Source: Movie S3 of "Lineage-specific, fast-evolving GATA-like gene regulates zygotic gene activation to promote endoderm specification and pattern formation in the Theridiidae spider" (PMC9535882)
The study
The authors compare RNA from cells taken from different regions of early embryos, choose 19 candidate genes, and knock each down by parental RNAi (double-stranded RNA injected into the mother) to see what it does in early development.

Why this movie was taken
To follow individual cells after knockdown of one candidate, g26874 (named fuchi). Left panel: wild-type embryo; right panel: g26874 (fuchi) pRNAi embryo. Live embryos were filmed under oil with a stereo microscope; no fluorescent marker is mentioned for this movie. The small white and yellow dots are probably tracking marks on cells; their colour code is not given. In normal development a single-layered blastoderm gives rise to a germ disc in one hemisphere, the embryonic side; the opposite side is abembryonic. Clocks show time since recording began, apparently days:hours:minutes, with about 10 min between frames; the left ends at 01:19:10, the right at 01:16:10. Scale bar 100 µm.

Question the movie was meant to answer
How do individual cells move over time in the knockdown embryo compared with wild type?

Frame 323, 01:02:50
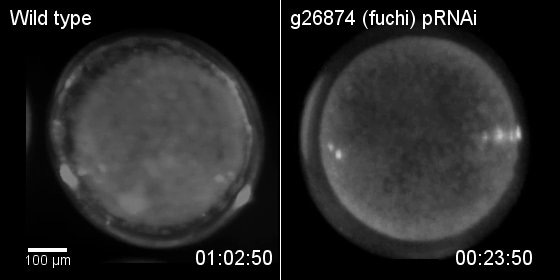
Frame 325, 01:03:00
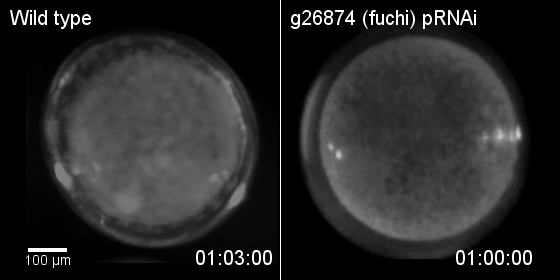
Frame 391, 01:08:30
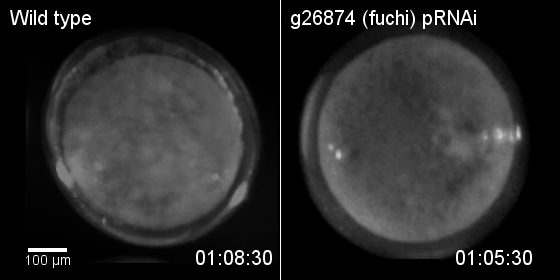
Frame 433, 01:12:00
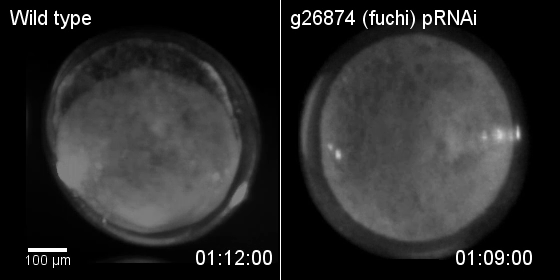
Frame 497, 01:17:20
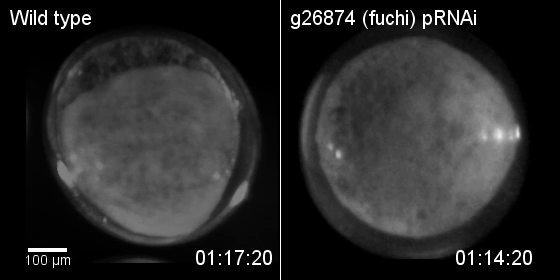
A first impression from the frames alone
A branching pale structure encloses a persistent ring with a dark hollow, which later disappears. Seen: a pale clump with arms enters the visible face. Beside it, a roughly round dark pocket a few tens of micrometres wide has a pale border. The ring is recognisable from frame 385 to 400, moves with the structure and blurs by about frame 415-433. Its persistence and shared motion argue against noise. Wild type shows nothing similar on its visible face. Inference: it could be a shrinking gap over yolk bounded by packed cells, a local ingression pit, one large yolk-rich cell circled by small ones, or dispersing inner cells. Its disappearance fits closure, but focus could also hide it.

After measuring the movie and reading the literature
Branching pale mass in one fuchi-knockdown spider embryo
In one spider embryo with the gene fuchi knocked down, a branched pale mass of unidentified cells appears on the flank and holds a dark hole about 30 micrometres wide for over four hours; in two of four other knockdown embryos a similar branched mass comes from the inner cell cluster at the pole breaking up.

The tests that would settle what this structure is, depth imaging and cell labels, do not exist in the movie, so its cause is untested.

What is seen is sound. In the one fuchi embryo of this movie, a pale, branched mass comes into view on the right flank with a dark, pale-bordered pocket in it. The pocket is about 30 µm across, can be followed in about 28 separate images over some 4.5 h, and moves with the surrounding tissue. Near frame 385 it stands out above everything else on either face, but at 391 and 400 other dark spots score higher, including two pockets flanking the mass. It is not unique.

The pocket keeps its width while its darkness fades, and narrows only when almost invisible. Texture elsewhere is unchanged. This resembles filling or covering more than a closing hole. No cell is seen to enter.

What is the mass? In two of four fuchi embryos of Movie S2, the compact cluster at the embryonic pole changes into a branched pale body with dark pockets at a similar recording time. The paper reports the thickening and its poor migration, but not this break-up in the parts I read. Loss of cumulus integrity is known after Ets4 knockdown, and dispersal after migration is normal.

The main embryo does not fit that simply. Its dense side lies to the left or behind. I fitted the turning of the visible surface as a sphere and carried the ring backward: at frames 275–303 its tissue was on the visible face, near the patch of widely spaced rounded cells, without any cluster. That patch's centre, carried forward, falls inside the later mass. Over most short steps the fit holds, but over 297–331 and 331–385 it fails its long-baseline check, because glare and the limb hide the moment of formation. Two Movie S2 embryos showing the sparse side have no clear structure there, and inner cells could migrate beneath the surface unseen.

I therefore lean only slightly to local packing of the sparse region, with the ring as a yolk-rich gap or single yolk-rich cell (45%), over the dispersing pole cluster (40%). Fixed embryos in Fig. 6I are earlier, with a thin abembryonic layer and few inner cells. A review calls the fate of the large cells unclear even in normal embryos.

Live nuclear and membrane labels from 34 to 44 h, with fuchi or forkhead staining of fixed siblings, would decide.

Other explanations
1) Break-up of the internalised cumulus/central endoderm cluster (about 40%). For: 2 of 4 fuchi embryos in Movie S2 show it directly, solidity 0.93-0.96 to 0.55-0.7 (one) and 0.90-0.93 to about 0.74-0.79 (other), frames 331-401, with dark pockets, at a similar clock; in fixed fuchi embryos, inner cells lie only near the embryonic pole (Fig. 6I). Against: the dense side is to the left/back here, no cluster crosses the face, and tissue was moving right when the structure appeared at the right limb. Inner cells moving independently around the hidden side are not excluded; migration was faint or absent in 64% of embryos, so possible in the rest.
2) One yolk-rich cell or globule circled by small cells: cannot be separated from a gap (part of the best explanation); 24-34 um fits.
3) Ingression pit (about 5%): no cell seen entering, no steady narrowing; few internalised cells away from the pole. Not directly tested.
4) Cell death or damage before lysis (about 6%): the paper reports surface breakdown in the worst embryos; nothing is extruded here by the end. Not directly tested.
5) Noise, compression, glare or focus artefact (about 4%): against it persistence, co-motion, unchanged texture elsewhere.

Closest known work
Nearest opened: PMC5574703 (passages), Ets4 knockdown: the cumulus loses integrity and its cells disperse at stage 5. Same: break-up of the inner cluster. Differs: other gene, normal germ disc, at its centre. Left as new: visible break-up in 2 of 4 fuchi embryos, and one branched mass with a ring on the opposite flank, origin unknown. PMC9535882 (opened): source; poor cumulus migration and reversed density shift, no branched mass or ring in the parts read. PMC9574639 (passages): normal cumulus cells disperse after migration; fate of the large contra-orbital (abembryonic) cells unclear; no such structure in the passages read. PMC4982120 (passages): pale perinuclear cytoplasm among yolk globules explains the pale/dark look. PMC4618530: abstract only, ingression at several sites in other spiders. Four searches found nothing closer.

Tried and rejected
Noise, repeated frames and global defocus as cause of ring or loss. Purse-string closure: a steady fall in diameter was expected and not found. Ring as unique feature: rejected, other spots score as high at 391 and 400. Pole cluster carried rigidly into view: not supported, since back-tracked tissue was already visible without a cluster; independent migration stays open. Hole counting by Euler number uninformative, rings mostly open at the threshold. Block matching failed in the fast turns at 265-275 and 305-325, hence the sphere fit.

